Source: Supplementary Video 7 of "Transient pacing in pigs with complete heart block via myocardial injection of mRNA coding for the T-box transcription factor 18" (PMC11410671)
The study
The authors inject naked synthetic mRNA coding for the embryonic transcription factor TBX18 into the heart muscle of rats and pigs, and test what it does to the heart's electrical activity. GFP mRNA is the control.

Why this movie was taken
It is the GFP mRNA control after the atrioventricular (AV) node was ablated (label "After AVABL"). Companion movies show sinus rhythm and TBX18 mRNA hearts. A healthy adult rat heart was injected at the left ventricular free wall, removed 3 days later, perfused by the Langendorff method and loaded with the voltage-sensitive dye Di-4-ANEPPS. Single panel: the heart is shown in a red colour display on black; the signal is derived from the voltage dye, but no colour key is given. The grey circle marks the injection site. A white star overlay in the last frame is not explained in the text. The printed clock runs from 0 to about 853 ms (final digits blurred). No scale bar.

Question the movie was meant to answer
After AV node ablation, where on the imaged surface does electrical activity start, and how does it spread relative to the injection site?

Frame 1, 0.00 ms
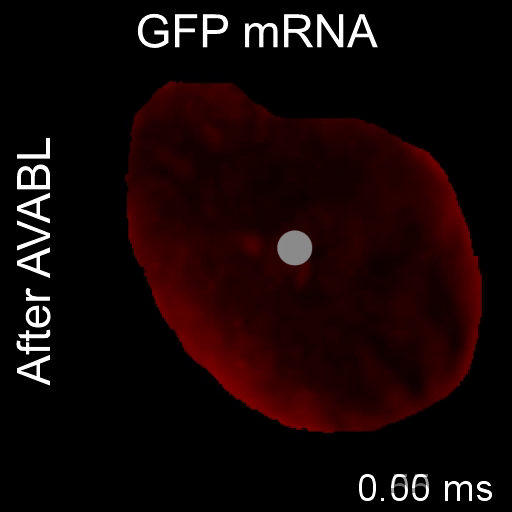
This is the surface of an isolated, Langendorff-perfused rat heart, where ventricular cardiomyocytes are joined end to end by gap junctions so that one depolarising cell can recruit its neighbours. Normally the sinus node fires first, and the AV node passes the impulse through the His-Purkinje network to both ventricles almost at once. With the AV node ablated, the ventricles should be cut off from that drive and must wait for a slower escape pacemaker, usually in surviving His-Purkinje tissue. Adult working myocytes rarely fire by themselves, because strong inward-rectifier potassium current holds them near their resting potential. GFP mRNA should not change that, so this control asks whether injection alone makes the left ventricular free wall a site of origin. Di-4-ANEPPS in the membranes reports voltage optically.

At the start, the myocardium is most likely at rest between beats: signal is low over most of the surface, with no wavefront, and the tissue around the injection mark is no more active than the rest. The somewhat stronger signal along the margins and in small patches could be residual polarisation differences, but without a colour key, uneven dye or edge and motion effects are equally plausible. One frame cannot settle this.

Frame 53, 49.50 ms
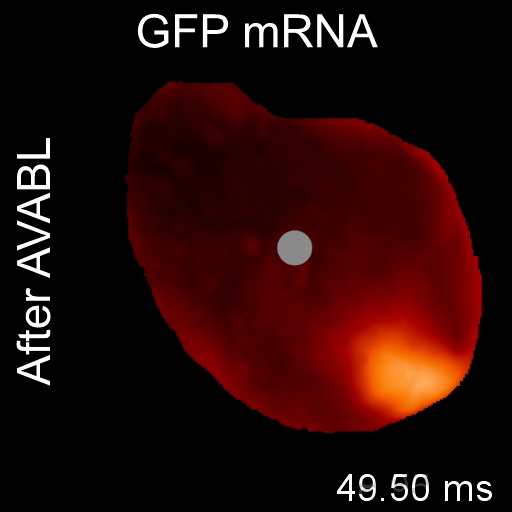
The ventricle has ended its rest and begun a beat away from the injection site. For about 46 ms the myocardium stays quiet; then one patch near the edge, probably toward the apex, rises faintly by about 47.9 ms and strongly by 49.50 ms. A local rise within a millisecond or two fits sodium channels opening in the upstroke, and supports reading stronger signal as depolarisation. The patch grows as its myocytes pass current to neighbours through gap junctions. The faint rise around it may be scattered light or depolarising muscle beneath the surface.

The tissue at the GFP mRNA site is not leading. The companion sinus-rhythm recording, of what looks like the same heart, also starts at this spot, so it is probably where the conduction system normally first reaches the epicardium. The likeliest driver is therefore an escape pacemaker feeding that system, in the AV junction or His-Purkinje network; a ventricular muscle focus, or a source out of view, is less likely but possible. The marginal signal seen earlier drifts only slowly during the wait, so it is probably uneven background rather than activity.

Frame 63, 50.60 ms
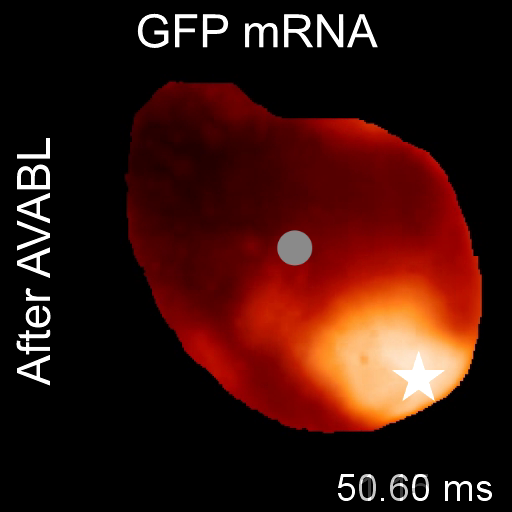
The beat is spreading from its first epicardial patch into neighbouring ventricle. In about 1.1 ms that patch depolarises further, and its front advances mainly inward, toward the injection site, which the strong signal has not reached. The GFP mRNA site is therefore still downstream. The star now sits on the early patch, so it probably marks the authors' site of earliest activation.

The front covers roughly a tenth of the heart's length in this time. For a typical rat heart that is around 1 m/s, quicker than usual muscle-to-muscle conduction, although there is no scale bar. The wave may be surfacing obliquely after Purkinje fibres excited deeper muscle over a wide area. A weaker rise beyond the front, just apical to the injection mark, could be a second breakthrough in the making, or simply light from depolarising muscle beneath.

The margins, which I took for static background, also rise slightly, so they probably carry some activity too.

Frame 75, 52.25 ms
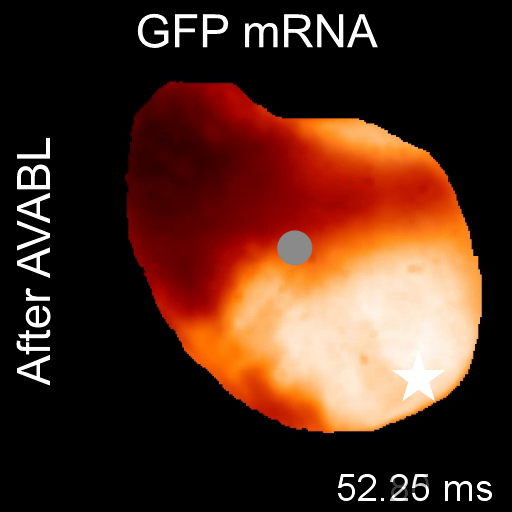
The ventricle is now being recruited from several places, not by a single wave. The starred wave keeps expanding and depolarises much of the probable apical half. Two margins fire on their own: one basal to the star, beyond a band that reaches half-depolarisation about 1.4 ms later, and one across the heart from the star, about 0.4 ms ahead of the muscle between. The marginal signal I first called background therefore includes real activation. The patch just apical to the injection mark also strengthens in place, but the muscle between it and the main front lags by only about a tenth of a millisecond before they merge, so it may be another breakthrough or a fast tongue of the same wave.

Near-simultaneous, separated activation is what Purkinje fibres or fast-activating deeper muscle would produce. That favours an escape impulse travelling through the conduction system, though a muscle focus that engages Purkinje fibres could look similar.

The wave has reached the apical edge of the GFP mRNA site, which is probably being activated passively from its neighbours. The probable basal region opposite the star is still near rest, either later-activated ventricle or tissue not coupled to this beat.

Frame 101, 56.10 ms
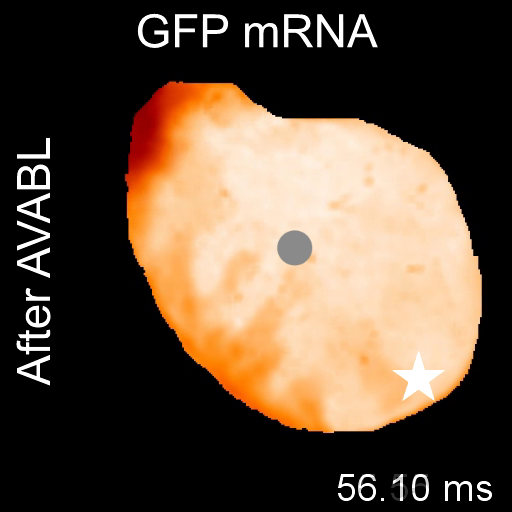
The beat now takes over nearly the whole visible ventricle. The starred wave and the activation from the margin basal to it close the less depolarised band between them by about 53.9 ms. Where such fronts meet they should die out, because inactivated sodium channels leave the muscle behind each one refractory.

The GFP mRNA site is swept up in this passage, about 3-5 ms after the star. Toward the base, activation from that margin runs ahead along the edge of the heart, leaving a lagging tongue of muscle that fills in by about 55.5 ms. Its timing is continuous along the edge, so it needs no breakthrough of its own. Only a shrinking basal edge remains low, so the quiet region I left open as possibly uncoupled is mostly late-activated ventricle.

Covering the surface in about 8 ms fits conduction-system help: in the companion TBX18 heart, where the wave spreads from one focus after the same ablation, a similar imaged area takes about twice as long. It cannot by itself locate the pacemaker. Early-activated muscle stays depolarised; its slight dimming near the star may be early repolarisation by transient outward potassium current.

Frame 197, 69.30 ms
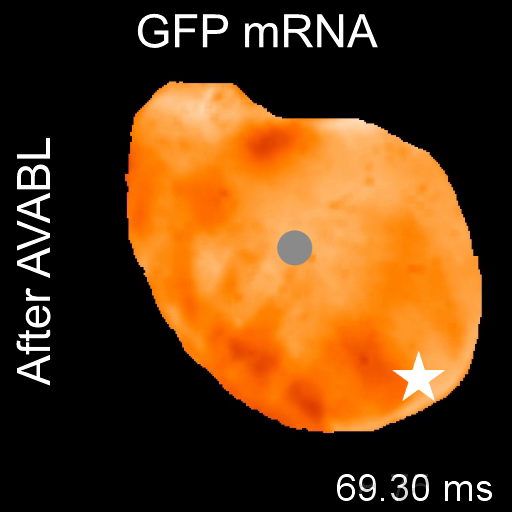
The ventricle finishes activating, then begins to repolarise. The last basal corner depolarises by 58.3 ms, so the whole visible surface fires within about 10 ms and that corner was late, not uncoupled. The signal then falls gradually almost everywhere, far more slowly than the upstroke rose. In rat myocytes, strong transient outward potassium current begins repolarisation early as sodium channels inactivate, while calcium current slows the fall.

Repolarisation deepens in place at several patches instead of sweeping across as a front. Muscle beside the star, among the first to fire, falls early, and the late basal corner stays relatively depolarised, as activation order predicts. But a patch basal to the injection mark falls fastest, from about 60.5 ms, though it fired after the star. Local differences in potassium current probably contribute; contraction could also distort the signal, if motion was not suppressed.

The GFP mRNA site declines with its neighbours, showing no distinct behaviour.

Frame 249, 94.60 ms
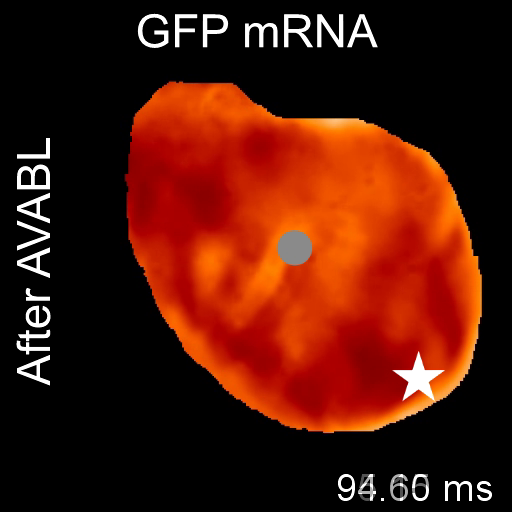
The ventricle keeps repolarising, with most of the visible muscle losing much of its depolarised signal by about 45 ms after the beat began. In rat myocytes, outward potassium currents outlast the inactivating calcium current, and inward-rectifier current completes the return to rest. The fall is gradual; it looks faster after about 72.6 ms only because playback covers more time per frame.

Muscle beside the star is still among the most repolarised, consistent with having fired first. The probable basal flank opposite it, however, now recovers just as deeply despite later activation, overtaking the patch that initially led. Activation order alone therefore cannot explain recovery; regional potassium current differences probably contribute.

A streak running from the injection mark, with a patch beside it, lags behind, refining my earlier "no distinct behaviour". Slower local repolarisation, mild injection injury, fibre structure or motion could explain this. It is not a new upstroke: no activity spreads from it. Contraction may exaggerate the persistently strong signal at the margins.

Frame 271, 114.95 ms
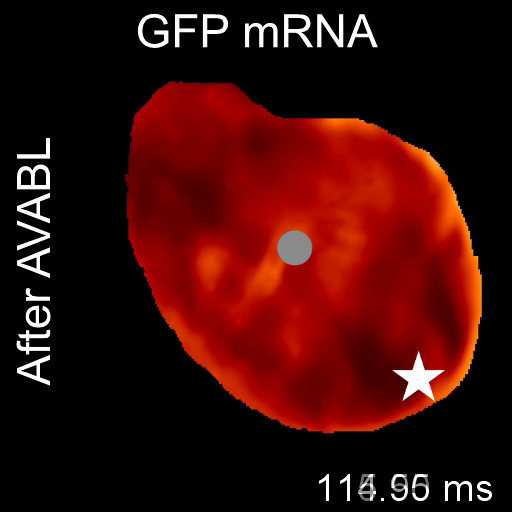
The ventricle is in the late part of repolarisation, about 65 ms after the beat began, and nearly all the visible muscle moves closer to rest. The decline is smooth and happens in place, as expected when potassium currents, increasingly the inward rectifier, outweigh fading inward current. In rat myocytes, sodium-calcium exchange carries inward current as it removes calcium, which may help prolong this tail.

The basal flank and the muscle beside the star remain the most recovered. The basal corner, last to fire, now loses much of its remaining depolarisation and nears its neighbours.

The streak and patch near the injection mark also decline, but stay above their surroundings, as does muscle on the mark's other side. Because the streak and patch keep nearly the same shape, a fixed structural, dye or motion effect gains some weight against slow repolarisation alone. No new upstroke arises at the GFP mRNA site or elsewhere, so there is no sign of an early afterdepolarisation or re-entry.

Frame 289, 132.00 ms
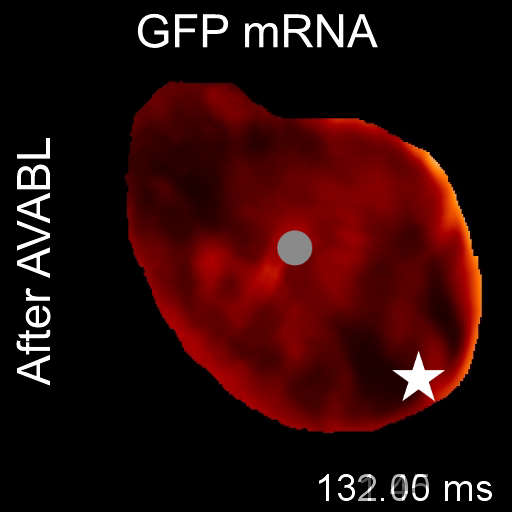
The ventricle is most of the way through repolarisation, about 83 ms after the beat began, but not everywhere at the same pace. Muscle beside the star and the basal flank have lost about nine-tenths of their depolarised signal and settle toward the level held before the upstroke. The inward rectifier probably dominates there now, and as the membrane becomes more negative, sodium channels should be recovering from inactivation, making the tissue excitable again. The basal corner, last to fire, now lies almost as low as the flank beside it, so its activation delay is nearly erased.

The muscle near the injection mark still lags. The streak, the patch and the area on the star side all fall, yet each stays well above its surroundings, with the streak about 1.6 times as strong. Before the beat these places barely stood out, which argues against a purely fixed dye pattern: slower local repolarisation, stronger dye response or motion fits better. The margin opposite the star's side also falls, but the edge running basally from the star stays strong, so part of that signal is probably not voltage.

The GFP mRNA site starts no new beat.

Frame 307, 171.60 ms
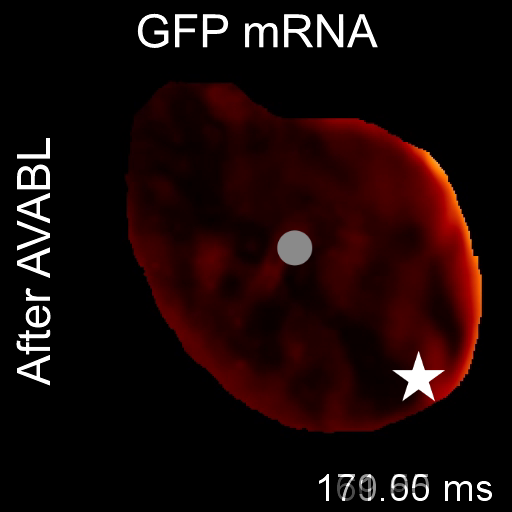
The ventricle completes most of its recovery and settles into diastole, about 122 ms after the beat began. The remaining signal fades in place across most of the surface, mainly before about 157 ms, then changes little. That flattening fits myocytes nearing the potassium equilibrium potential, where little driving force remains and the inward rectifier holds them at rest. Muscle beside the star changes least because it had already recovered, and the muscle just basal to the injection mark reaches nine-tenths recovery about 101 ms after onset, some 15 ms later.

The streak and the area on the star side reach that stage only after about 119 ms, and the patch has not quite done so. All three still lie above the level they held before the beat, so their remaining signal is probably late repolarisation or slow motion rather than fixed dye or structure. The edge running basally from the star stays strong, further evidence that much of its signal is not voltage.

Sodium channels should now be largely available again, yet no site fires. The GFP mRNA site shows no sign of diastolic depolarisation; the ventricle is probably waiting for its escape pacemaker.

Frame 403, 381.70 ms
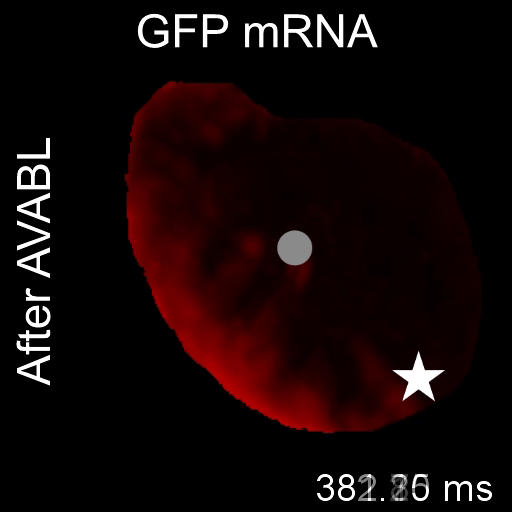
The ventricle stays in electrical diastole for this whole interval. No upstroke or spreading front appears, so by 381.70 ms it has gone about 333 ms since the last beat began. That pause is not yet unusual for this preparation: in the companion sinus-rhythm recording, of what looks like the same heart, the two beats are about 346 ms apart. Only a longer wait will show that the ventricle has slowed.

The signal does redistribute. The edge running basally from the star fades gradually to almost nothing, while the opposite flank rises from about 235 ms, some 185-190 ms after the beat began. These reciprocal changes take 100-200 ms, against a few milliseconds for the upstroke, so the heart is probably relaxing, refilling or shifting slightly. Baseline drift is possible, and slow depolarisation of the flank is less likely. The fading edge was therefore not fixed background; motion after contraction explains it better.

Small spots beside the GFP mRNA site brighten slightly with the flank but recruit no neighbours, so they give no evidence of a pacemaker there.

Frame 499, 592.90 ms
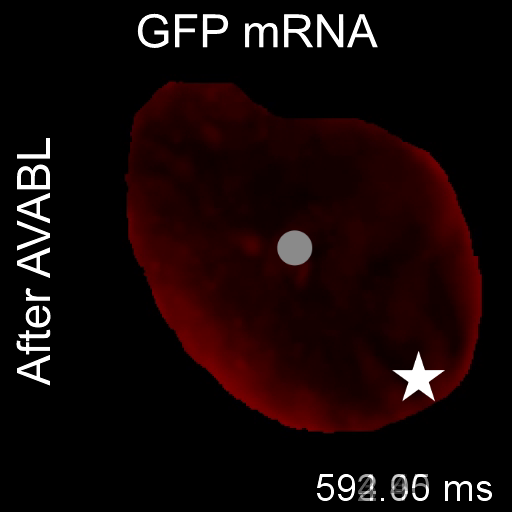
The ventricle remains in electrical diastole and still waits for its next beat. About 545 ms have now passed since the last one began, with no upstroke or spreading front, so the rate at this moment must be below about 110 beats per minute, clearly slower than the roughly 346 ms sinus interval of the companion recording. A slow escape pacemaker is the likely reason. The myocytes are probably held near rest by inward-rectifier current, while the hidden pacemaker depolarises too slowly, or in too little tissue, to register here.

The earlier redistribution reverses. The edge running basally from the star regains signal from about 430 ms and has nearly levelled off by about 558 ms, while the flank opposite the star holds until about 460 ms and then fades to a plateau by about 570 ms. A flank that rises and falls without firing is unlikely to be a depolarising pacemaker. Both margins settle close to the levels they held at the start of the movie, before the first beat. That fits slow mechanical relaxation and refilling better than baseline drift, which would not be expected to return, or atrial beats, which should disturb the signal more often.

The spots beside the GFP mRNA site dim too, and nothing starts there.

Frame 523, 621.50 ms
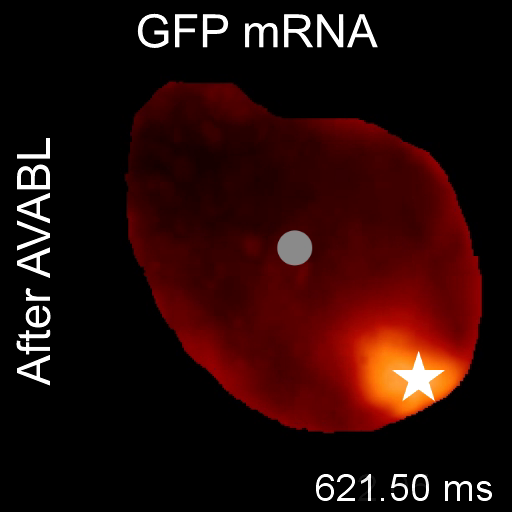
The escape pacemaker fires again, and the impulse reaches the surface at the starred muscle, as in the first beat. The myocytes there stay at diastolic level until at least about 616 ms, rise faintly by 619.85 ms and depolarise strongly by 621.50 ms, a speed that fits sodium channels opening. The two onsets are about 572 ms apart, or roughly 105 beats per minute, against about 346 ms in the companion sinus-rhythm recording. In other rats, AV node ablation left a junctional escape rhythm of 113 ± 37 beats per minute (PMC6502940), so this rate fits an AV junctional pacemaker.

Returning to the same place after so long a pause favours one stable focus or exit route over a chance ectopic beat, and makes sustained re-entry unlikely. The sinus beats of the companion recording also surface first here, so the star more likely marks a normal exit of the conduction system than the pacemaker itself. The starred muscle shows no slow diastolic ramp, which agrees. A small muscle focus remains possible.

The patch now recruits its neighbours, mainly inward. The GFP mRNA site brightens only slightly with its surroundings, probably from scattered light or deeper activation, and again does not lead.

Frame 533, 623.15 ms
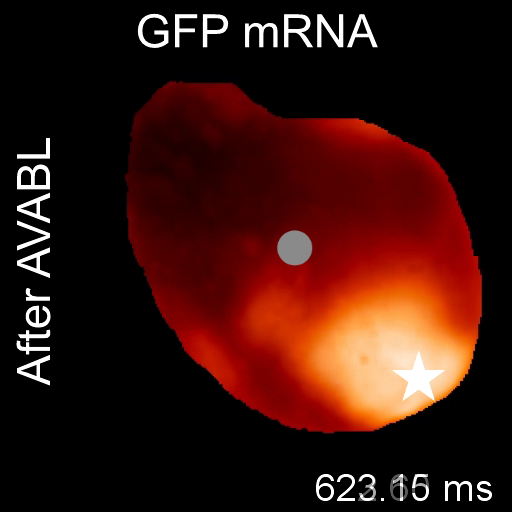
The second escape beat is following the route of the first, with ventricle recruited from more than one place. In 1.65 ms the starred muscle depolarises further and its front advances mainly inward, while the patch just apical to the injection mark rises by 622.60 ms and strengthens across a slightly lagging strip. Repetition makes a chance event unlikely, but the lag is so small that the patch could be a breakthrough or a fast tongue of the main wave.

The margin across the lagging band rises again, as does the basal part of the edge running from the star. These changes take about a millisecond, unlike the slow diastolic drift, so they probably include real activation. The companion sinus-rhythm recording, of what looks like the same heart, shows the starred site, the patch and both margins in the same arrangement. The escape impulse therefore probably enters the normal His-Purkinje route, which points to a source upstream, at the AV junction or His bundle, more than to a distal Purkinje cell or muscle focus.

The GFP mRNA site is still ahead of the strong front, and the basal flank stays near rest, so the injected muscle is again a follower.

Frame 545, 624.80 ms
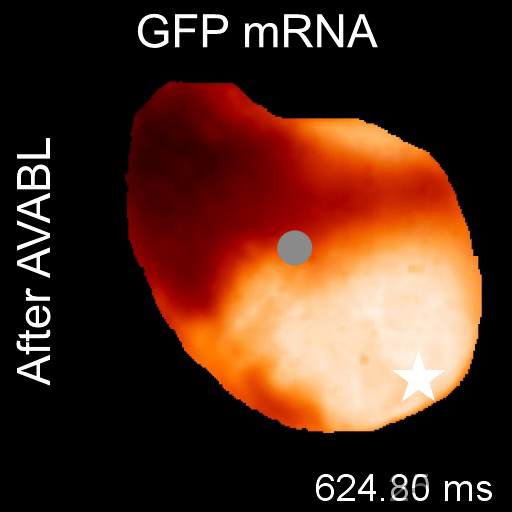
The second escape beat now captures the GFP mRNA site, which again fires as a follower. The starred wave joins the patch just apical to the injection mark at about 623.7 ms. The combined front reaches the mark's apical edge by about 624.3 ms, nearly 3 ms after the star depolarised strongly. Muscle nearest the mark is therefore probably recruited through that patch as much as directly from the star, while a short lagging notch between the two fills in.

Toward the base, the edge running from the star depolarises strongly and spreads inward, leaving a narrowing, less depolarised band ahead of the main front. It reaches half-depolarisation about 1.5 ms before that band, so it is the clearest separate breakthrough, and real activation rather than only the slow drift seen there in diastole. The opposite margin also depolarises, and the band separating it from the starred wave shrinks.

The basal flank stays near rest, as in the first beat. Such a closely repeated sequence fits fixed Purkinje or deep-muscle exits.

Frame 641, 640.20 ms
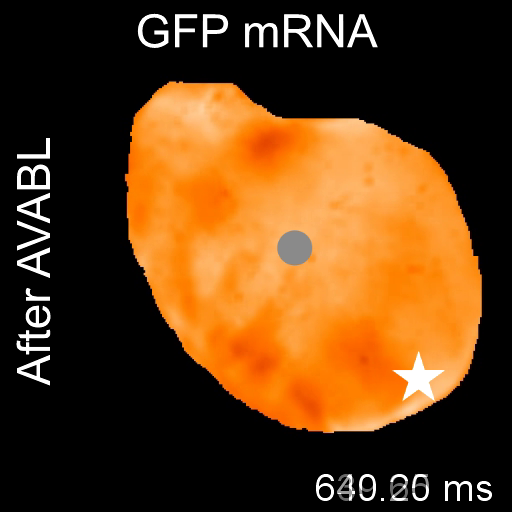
The second escape beat finishes activating the ventricle and turns to repolarisation, following the first beat almost step for step. By 627.00 ms the fronts have fused and the GFP mRNA site is fully depolarised within them. Activation again runs ahead along the basal edge and leaves a lagging tongue of muscle; it arrives continuously from the margin basal to the star, so the tongue more likely reflects the path of that wave than a separate exit. The basal corner is last, still incomplete at 629.20 ms and depolarised by 631.40 ms, so the visible surface again fires within about 10 ms. Such stable spread fits muscle fully excitable after a long diastole.

Repolarisation then proceeds slowly and in place, probably as transient outward potassium current opposes calcium current. Muscle beside the star and the patch basal to the injection mark fall early again, though the latter fired later. This repetition favours stable regional potassium current differences over chance, but contraction would repeat too, so motion is not excluded. Muscle around the GFP mRNA site declines smoothly and launches no second upstroke.

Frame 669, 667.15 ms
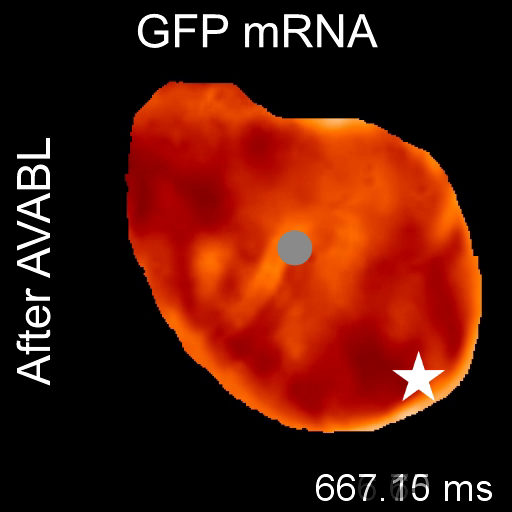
The ventricle repolarises from its second escape beat, and about 46 ms after onset most of the visible muscle has lost much of its depolarised signal, as in the first beat. The fall is gradual and in place, fitting outward potassium currents outlasting the inactivating calcium current.

The regional pattern repeats too. Muscle beside the star recovers early, while the late-activated basal flank overtakes the patch basal to the mark by about 653-659 ms. If the signal follows voltage, the flank's action potentials must be shorter, probably because of stronger potassium current there. The basal corner, last to fire, again lags.

The streak and patch near the GFP mRNA site reappear because their surroundings fall faster, not because they depolarise again. Their return makes chance unlikely, but slower local repolarisation, mild injection injury and contraction acting on fixed structure remain possible. Contraction may also sustain the strong signal at the margins. No new beat starts at the injection site.

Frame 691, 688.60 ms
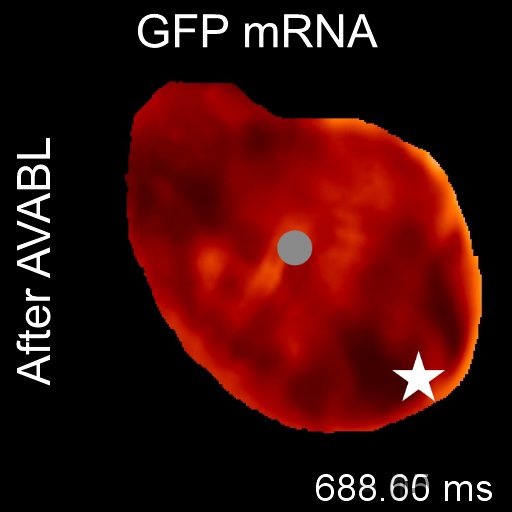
The ventricle moves into late repolarisation about 68 ms after the second escape beat began, reaching much the same state as the first beat did after 65 ms. Nearly all the visible muscle loses depolarised signal smoothly and in place, as expected when potassium current increasingly outweighs the fading calcium and exchanger currents. Such close repetition suggests that action potential duration is stable from beat to beat at this slow escape rate.

Muscle beside the star and the basal flank again recover furthest, and the late-firing basal corner falls toward its neighbours. The streak and patch near the GFP mRNA site, and muscle on the mark's star side, lag again but decline and shrink inward. That fits cells finishing repolarisation at different times better than a purely fixed dye pattern, though subsiding contraction could contribute. The margin near the star dims, while the edge running basally from it stays strong, so motion probably still affects that edge. No early afterdepolarisation or new beat appears at the injection site.

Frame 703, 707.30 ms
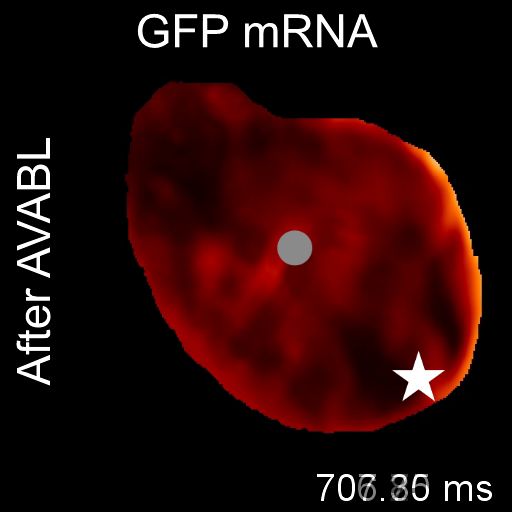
The ventricle is most of the way through repolarisation, about 86 ms after the second escape beat began, and again closely matches the first beat at the same stage. Most of the visible muscle falls toward diastolic level in place, with no front, as the inward rectifier probably takes over and sodium channels recover from inactivation. The basal corner sinks almost to the level of the flank, while muscle beside the star changes least because it had already recovered.

The muscle near the GFP mRNA site lags in the same way as before. The area on the star side, the streak and the patch all lose signal, but each remains about 1.3 to 1.9 times as strong as its surroundings, so they trail the rest of the ventricle instead of rejoining it. The same delay in both beats fits stable regional differences in action potential duration, though contraction subsiding the same way each beat could mimic it. The edge running basally from the star stays strong while its most basal end dims, so motion probably still contributes there. The injection site starts no new beat.

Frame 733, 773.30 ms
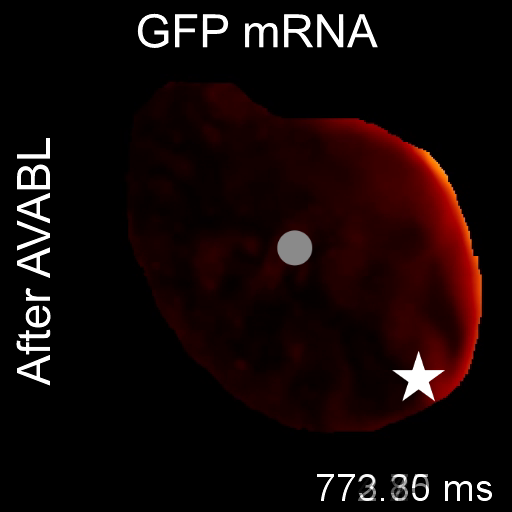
The ventricle completes repolarisation and returns to electrical diastole, about 152 ms after the second escape beat began. The remaining signal fades in place, quickly until about 721 ms, then more slowly. This flattening resembles the first beat and fits myocytes approaching the potassium equilibrium potential, where the inward rectifier holds them at rest.

The streak and the area on the star side near the GFP mRNA site reach nine-tenths recovery about 120 ms after onset, and the patch about 131 ms, against 80-90 ms for the flank and the muscle beside the star. The streak and patch then return to the level they held before the beat, so little of their earlier contrast was fixed dye or structure. Delayed repolarisation or subsiding contraction explains most of it. The margin opposite the star's side also falls to near baseline, whereas the edge running basally from the star stays far stronger than the interior, though it dims by about a quarter after about 735 ms, more like slow motion than conduction.

The injection site shows no diastolic rise. If the roughly 572 ms interval holds, the next beat is due near 1,193 ms, after the movie ends.

